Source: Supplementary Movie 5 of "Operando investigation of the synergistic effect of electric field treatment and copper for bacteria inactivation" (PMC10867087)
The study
The authors use a lab-on-a-chip device with curved gold electrodes on glass to apply electric field treatment (EFT), copper ions, or both to Staphylococcus epidermidis immobilized on a poly-L-lysine-coated surface, and examine membrane damage under the microscope.

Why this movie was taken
It is the EFT-only example in a single-cell comparison of Cu-only, EFT-only and EFT-Cu. Only the fluorescence channel is shown, as one panel. Red is propidium iodide (PI), added before the experiment; it enters bacteria with a compromised membrane and fluoresces much more strongly when bound to DNA. The yellow circle marks the area of the cell the authors followed, in a high-field region. Pulses for this set were 2 µs wide with a 2 ms period (10,000 pulses, about 20 s in all); exactly when they start relative to the clock is not stated. The main text gives 0 mg/L copper for EFT-only. The printed clock is in seconds, from 0 to about 3.7 s. Scale bar 2 µm.

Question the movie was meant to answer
Does PI fluorescence in an individual bacterium change under EFT alone, and if so, with what time course?

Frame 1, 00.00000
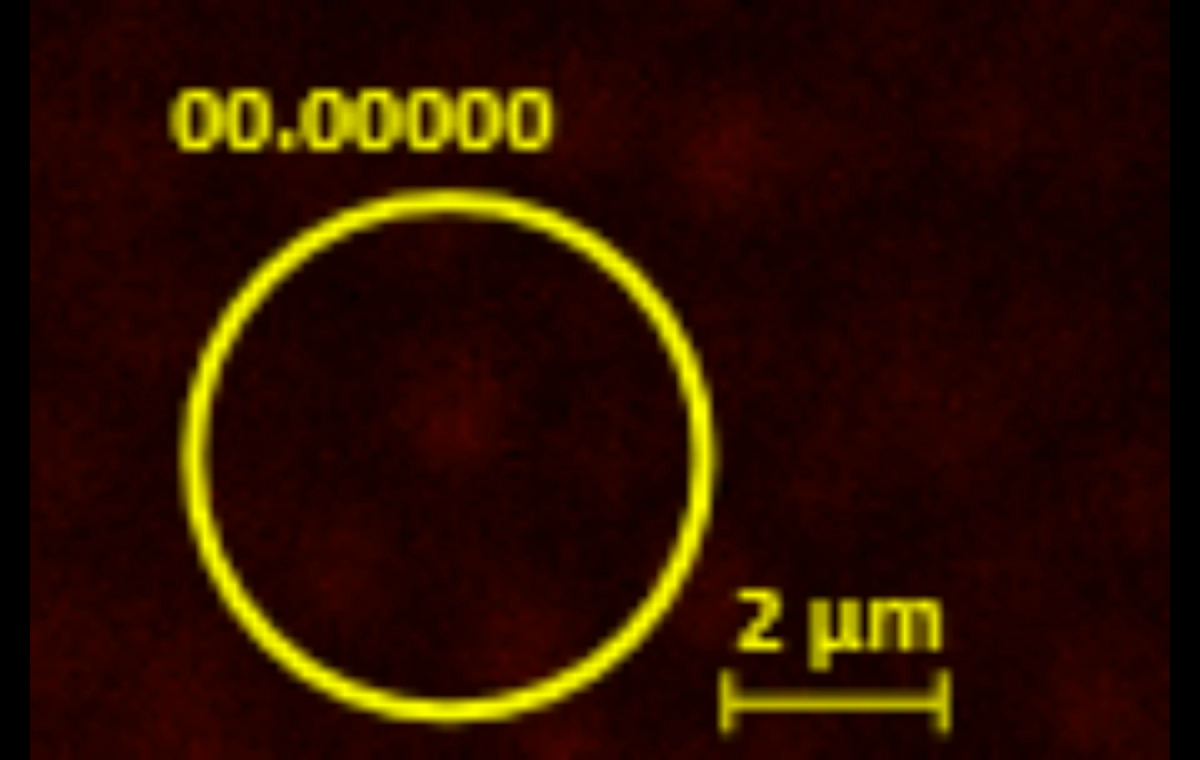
The followed bacterium is keeping propidium iodide (PI) out, so its membrane still appears to be an effective barrier. It is only a faint, diffuse patch barely above background; two similar patches lie inside the circled area and others outside it. On a similar chip, live S. epidermidis showed a faint glow because PI gathers outside the membrane before it reaches DNA (PMC11339917), so these patches need not mean leakage. Without a transmitted-light channel, the cell's outline cannot be seen.

Staphylococcus epidermidis is a Gram-positive coccus, typically under 1 µm across, with a thick, porous peptidoglycan wall around a single plasma membrane. The wall bears turgor, while the membrane holds ion gradients and a voltage, negative inside, that help power transport and ATP synthesis. PI is a doubly charged cation that an intact bilayer largely excludes, although the dye can probably cross the wall; once inside, it binds nucleic acids and brightens strongly.

The experiment asks whether electric pulses alone can breach this barrier. From electroporation work, an external field charges the membrane, most strongly where it faces the electrodes, and above a threshold water-filled pores open. Charging the bilayer commonly takes a few microseconds (PMC11339917), so a 2 µs pulse may charge it only partly if the surrounding water conducts poorly, and a strong local field is needed. Brief pores would admit limited dye; lasting ones should let PI signal climb. Whether pulsing has begun is unknown, so this frame is a low-signal reference.

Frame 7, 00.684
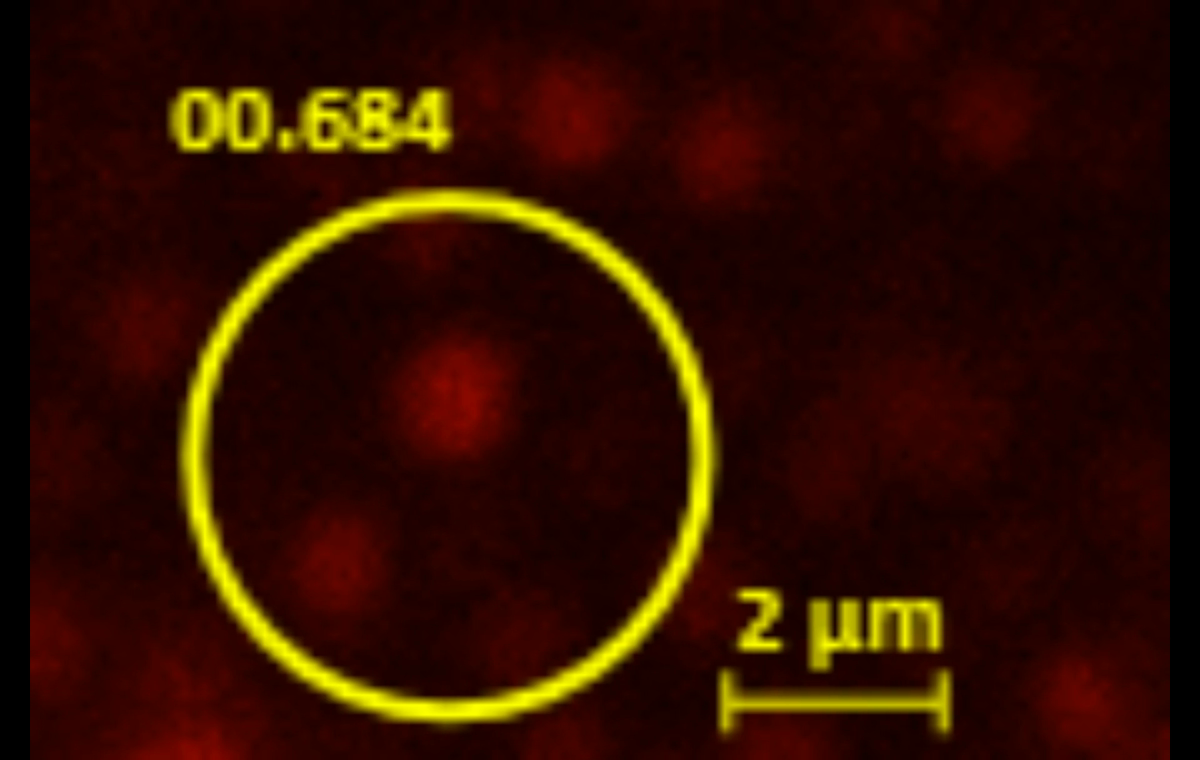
The followed bacterium is now letting PI in. Its signal climbs in steps at each new reading, through 0.213 and 0.443 s to its highest so far at 0.684 s, so its membrane has become permeable enough for dye to reach nucleic acid. Several neighbours, including a dimmer one inside the circle, brighten over the same interval while the space between cells stays dark. That argues against a general rise in illumination or free dye, though a focus shift could contribute.

The shared timing suggests a common trigger, probably the pulses; on a similar chip, PI began to rise right after pulses started (PMC11339917). If they began near clock zero, about 340 have been delivered, yet the field has been on for under 1 ms in total. PI therefore probably enters largely between pulses, through pores that outlast each one, and is retained by binding DNA. Unequal brightness may reflect local field, cell size or membrane state. Lasting damage remains unproven.

The initial faint patches coincide with these cells, so they were bacteria with dye at or near their surface. A slight leak before pulsing is possible, but the faint glow alone does not show it.

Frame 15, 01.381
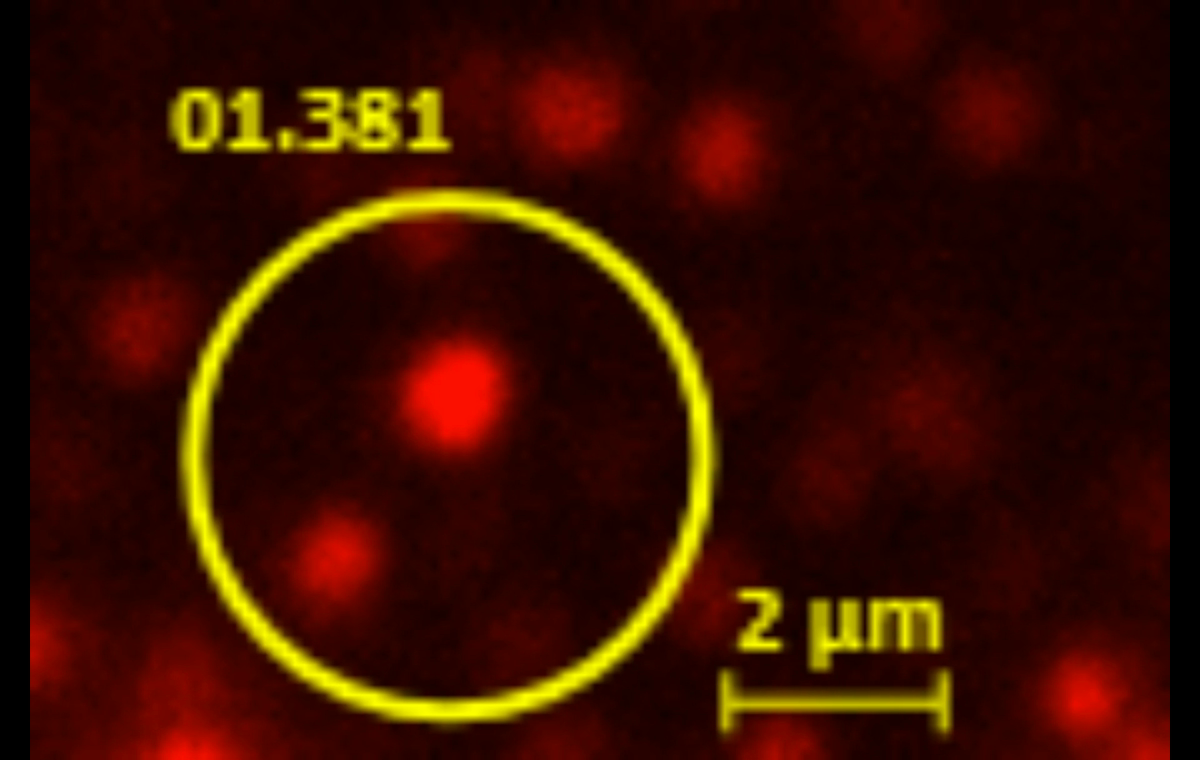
The followed bacterium is taking up PI faster, with no sign that its membrane has resealed. Its signal climbs more than twice as fast between 0.684 and 1.139 s as it did before, and by 1.381 s its centre has reached the detector or display limit, which hides further uptake. A leak of fixed size would give steady or slowing entry, so the speed-up suggests that permeability is growing, probably as successive pulses open, renew or enlarge pores. Uneven brightness scaling could exaggerate this. DNA acts as a sink, keeping free dye low inside and sustaining the inward gradient. The signal stays confined to the cell, so nothing here suggests the cell bursting or spilling DNA.

The second circled cell also speeds up but remains below the limit, and a neighbour well outside the circle, beyond the scale bar, doubles its signal between 0.906 and 1.381 s. Others gain steadily, while several faint cells barely change. Because the circled pair are only about 2 µm apart, the electrode field is probably similar for both. Differences in wall, membrane, DNA content or focus are therefore likelier explanations than field alone.

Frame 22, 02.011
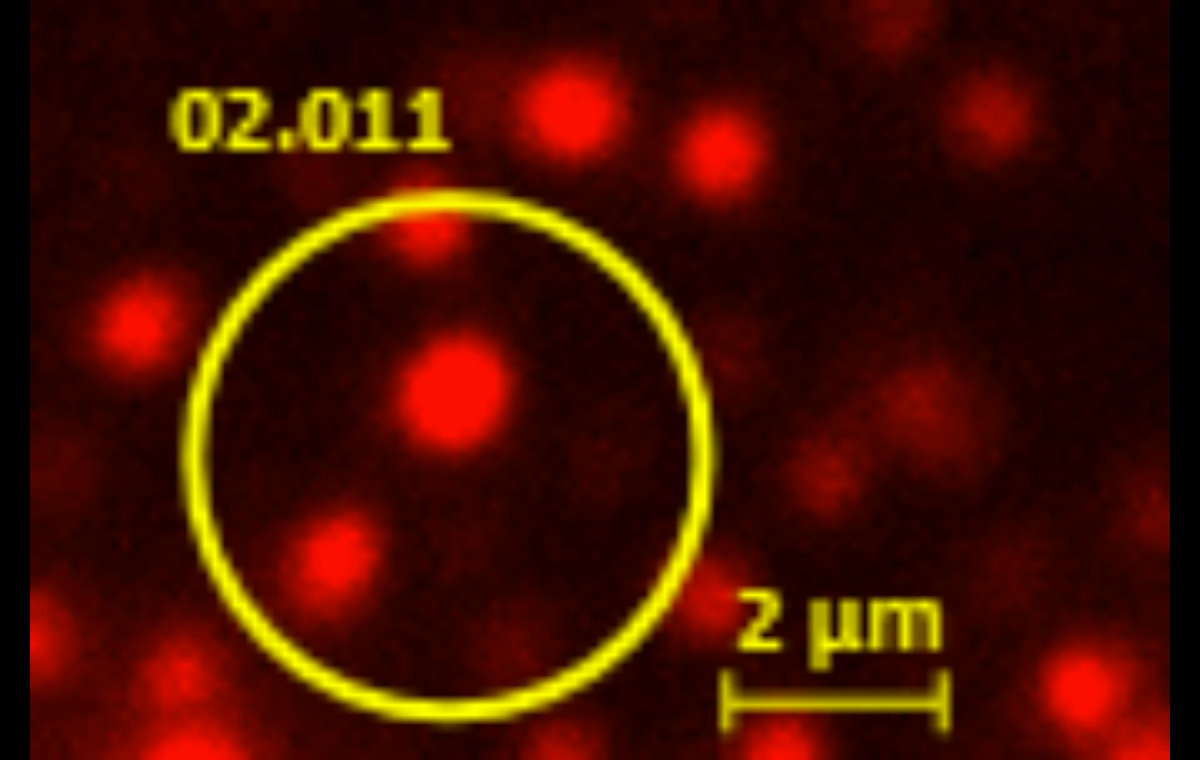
Permeabilization is now becoming conspicuous across the population, as neighbours that had been filling slowly enter a fast phase of uptake. The cells just above the circle, beside it and under its rim gained only gradually up to 1.381 s, then take up PI roughly two to four times faster through 1.599 and 1.799 s, and approach the detector limit by 2.011 s. The pair to the right of the circle is still faint, but its smaller member is beginning to rise.

If pulsing began near clock zero, about 1,000 pulses have now been delivered. A slow start followed by a surge, arriving later than in the followed cell, fits cumulative damage, in which repeated pulses probably enlarge pores or keep them from resealing, at a rate set by each cell's membrane and local field. The surges begin from different brightness levels, so uneven display scaling does not readily explain them, and steady leakage through early pores fits less well. The gaps between cells stay dark, which argues against a general signal increase.

The second circled cell keeps gaining PI and reaches the limit at its centre by 2.011 s. The followed cell's centre is already clipped, so its bright area widens slightly but cannot reveal whether uptake has slowed; this need not mean swelling.

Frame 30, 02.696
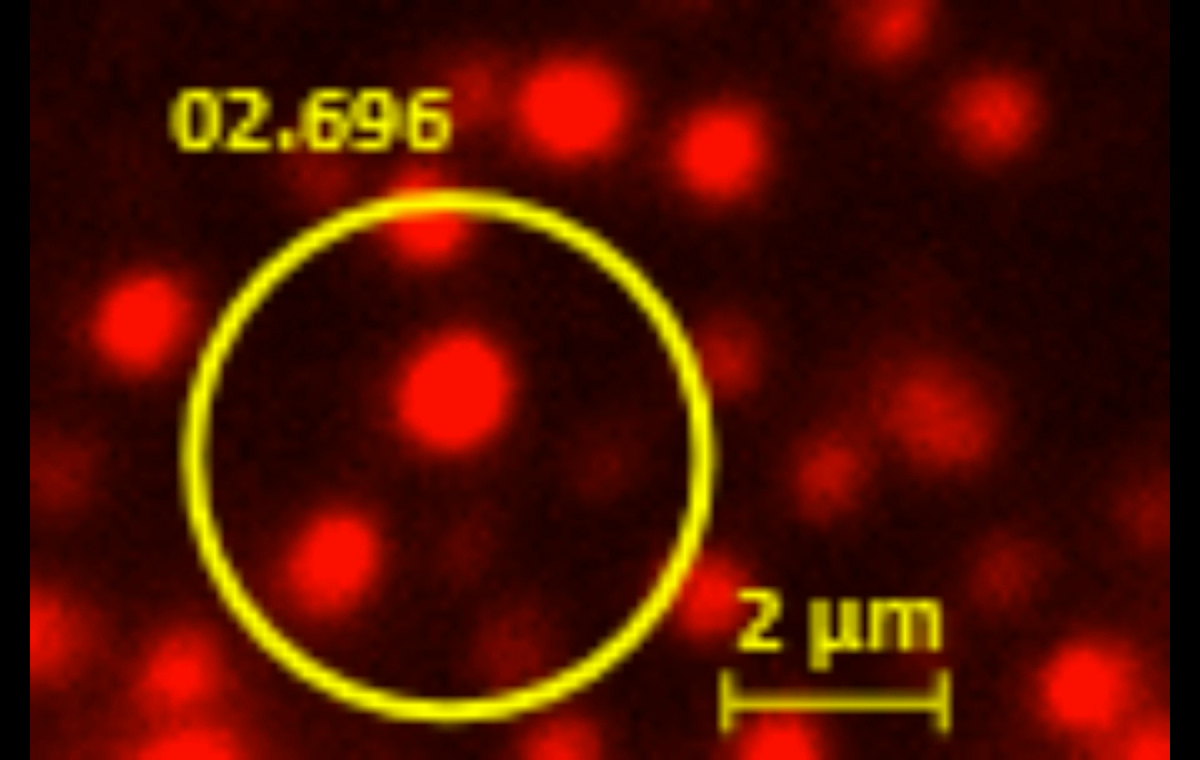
Permeabilization is still spreading to slower cells, while the earliest responders offer little new information. Two cells beyond the bright pair above the circle, and the larger member of the pair beside the circle, gain PI through 2.245, 2.483 and 2.696 s at close to their fastest rate so far, so that pair was delayed rather than resistant. A very faint cell at the circle's right rim also becomes distinct, and weak patches emerge inside the circle, so it probably holds more than two bacteria, some perhaps out of focus.

Over about 1,350 pulses, if pulsing began near zero, this wide spread of timing suggests that each membrane reaches substantial leakage at its own pace. These cells too gained little before speeding up, which favours pores that grow or multiply with continued pulsing over a constant slow leak only now becoming detectable.

Both main circled cells are now clipped at their centres, the second since about 2.0 s. The followed cell's unsaturated edge still brightens, by roughly a tenth over this interval and more slowly than before, so its uptake is probably slowing as dye inside nears equilibrium. The cells below left of the circle are close to the limit themselves, so their smaller gains cannot be read as resealing.

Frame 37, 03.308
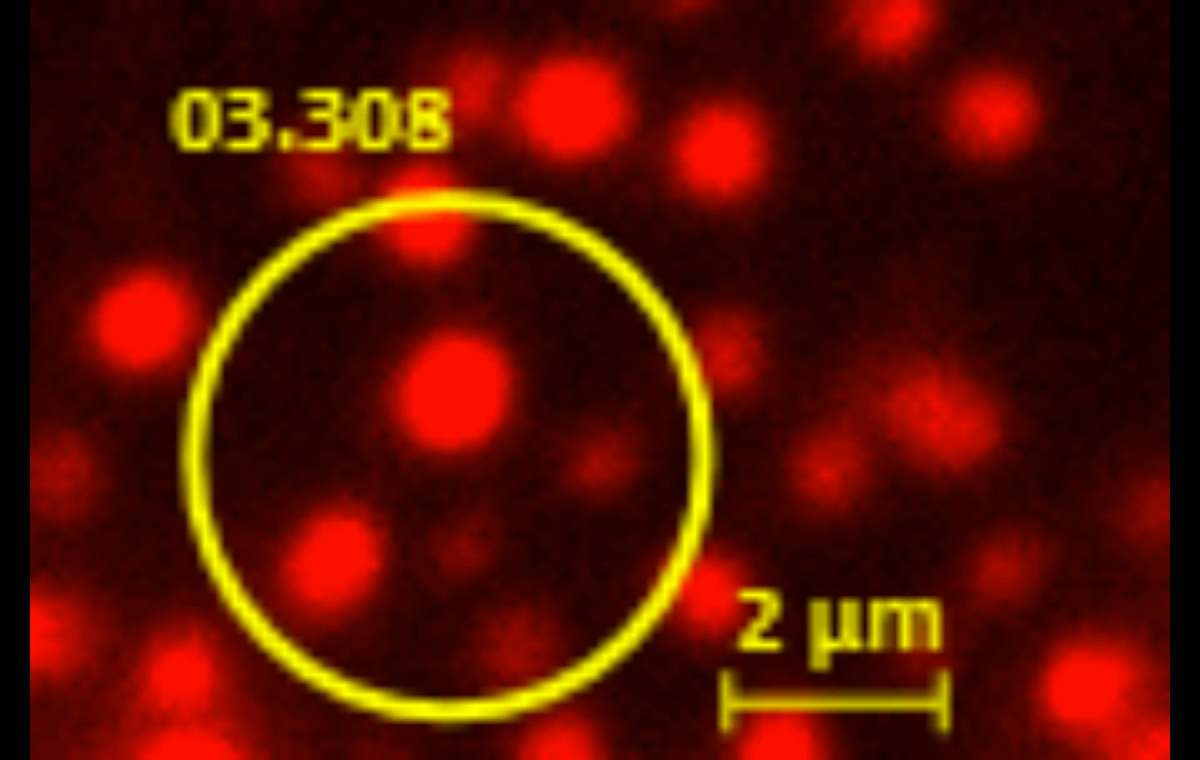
The membranes of late-responding bacteria are still becoming leaky, while cells already loaded with PI are mostly clipped and can show little change. The clearest newcomer is inside the circle, to the right of the followed cell: a barely visible patch at 2.696 s strengthens through 2.898 and 3.103 s into a compact spot by 3.308 s, supporting my guess that it was a bacterium. The two cells beyond the bright pair above the circle and a faint pair just above its rim also gain PI. Bright cells stay similarly sharp, so a focus shift is an unlikely sole cause.

The followed cell remains clipped, and even its unsaturated edge brightens by only about 5%, hinting that uptake has slowed further, probably as dye and its binding sites near equilibrium. Its retained signal cannot show whether pores are still open. The smaller member of the pair beside the circle gains almost nothing while still well below the limit, so saturation of the detector does not explain its pause; limited permeability, partial resealing or poor focus might, though half a second is too short to call it a plateau. About 1,650 pulses would have passed if they began near zero.

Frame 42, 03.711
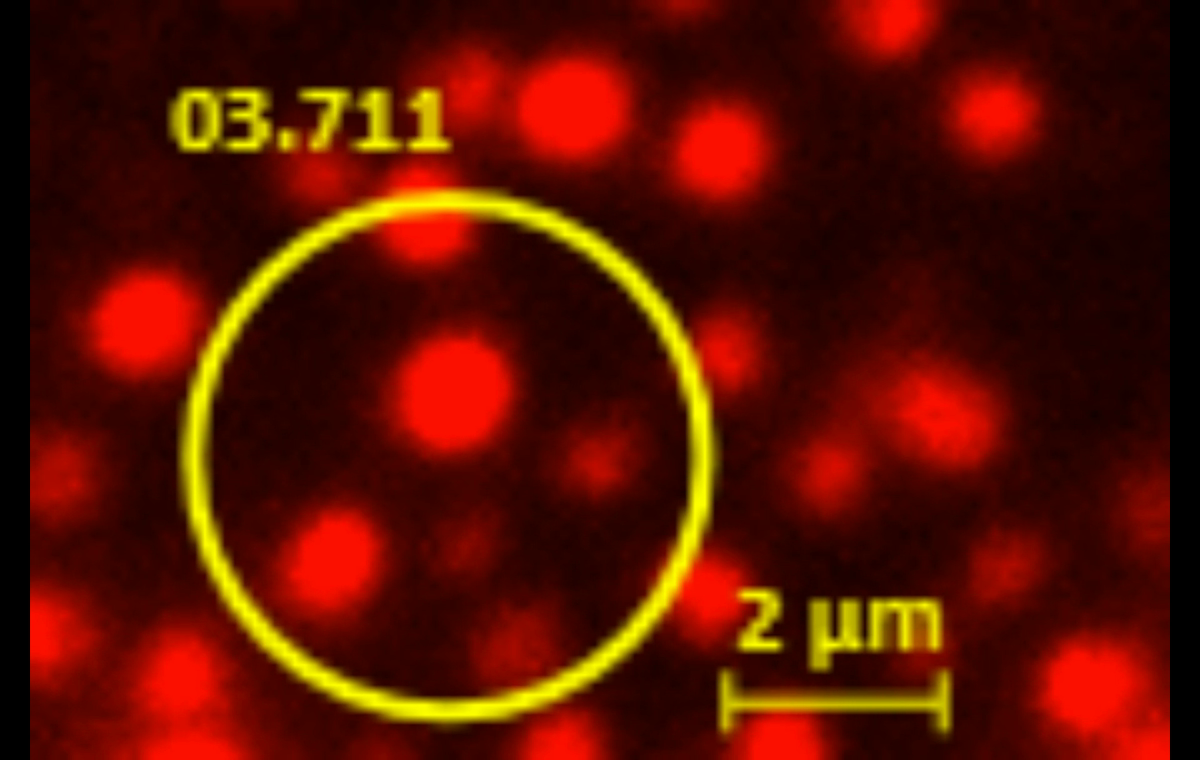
Bacteria that are not yet saturated are still admitting PI, so the population has slowed but has not reached a plateau in uptake. The late responder inside the circle brightens by about a quarter through 3.506 and 3.711 s, and the larger member of the pair beside the circle and the cell at the circle's right rim gain clearly too. The smaller member of that pair, which had paused, gains about a tenth, so it had neither fully resealed nor run out of accessible DNA. Even the faintest patch inside the circle keeps creeping up, so it is probably a slowly leaking cell, perhaps out of focus.

The followed bacterium keeps its clipped signal and nearly constant edge, which fits dye binding nearing equilibrium. It does not visibly lose its stained contents.

PI fluorescence thus rises in this bacterium within about a second and stays high, without added copper. The pulses are the likely cause: in the study's copper-only movie, without pulses, the followed cell first shows PI at about 14 s and most neighbours stay unstained for nearly a minute. If pulsing began near zero, only about 1,850 of 10,000 pulses have passed, so this movie cannot show whether the membrane reseals or the cell survives after treatment.

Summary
A *Staphylococcus epidermidis* cell relies on its plasma membrane to hold ion gradients and exclude the charged dye PI; the porous wall outside probably gives little resistance. From electroporation work, pulses charge the membrane until pores open, letting PI reach nucleic acid, brighten and accumulate.

At clock 0 the bacteria are nearly dark, with a few faint patches. The followed cell gains PI from the first readings (0.213 to 0.684 s), then more than twice as fast, and its centre reaches the detector or display limit between 1.139 and 1.381 s. Its circled neighbour reaches it at about 2.0 s. Cells above and beside the circle load strongly between 1.381 and 2.011 s, and others, including a late responder inside the circle, become distinct between about 2.2 and 3.3 s. At 3.711 s many unsaturated cells are still gaining.

Permeabilization therefore spreads cell by cell, without visible bursting or loss of stained contents. Repeated pulses probably open, renew or enlarge pores, with dye leaking in between pulses; the movie does not show the pores themselves.

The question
Yes: PI fluorescence rises in the followed bacterium without added copper. It is near background at 0 s, climbs slowly to 0.684 s, speeds up, and is clipped by 1.381 s. From 2.011 to 3.711 s its unsaturated edge brightens by only about a fifth, ever more slowly, suggesting that uptake slows.

The movie answers clearly that PI rises, but only partly for time course and cause. Clipping hides the true plateau, the pulse start is unknown, so any delay cannot be measured, and no unpulsed cell is shown. The study's copper-only movie helps: without pulses, its followed cell first shows PI at about 14 s and levels off near 40 s, while most neighbours stay unstained. On a similar chip, pulses of the same width and number made PI rise at once and finished within about 10 s (PMC11339917). About 3.7 s of a roughly 20 s treatment cannot reveal resealing or death.

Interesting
First, bacteria only micrometres apart load at very different times. Their membranes may differ in composition, voltage or growth stage. The spread is clear, its cause uncertain; mapping the field and pairing PI with membrane-voltage and cell-cycle reporters would test this.

Second, cells that are brighter at 0 s tend to load earlier (rank correlation with loading time about -0.5 in 21 cells). The early glow may be dye held outside an intact membrane (PMC11339917) or slight prior leakage. My confidence is low: crowding could contribute, and one of the brighter initial patches, low in the circle, loads only near 3 s. A longer baseline before pulsing, with transmitted light, would show whether initial PI predicts uptake.

Third, many cells fill slowly and then surge, the followed cell near 1 s, those above the circle near 1.7 s and the late responder near 2.8 s. The surges begin from different brightness levels, so display scaling is unlikely to explain them. Pores may grow or merge after enough pulses; I am fairly confident of the pattern, less of its cause. Stopping the train after different pulse numbers, and recording unclipped signal, would test whether the surge needs further pulses.

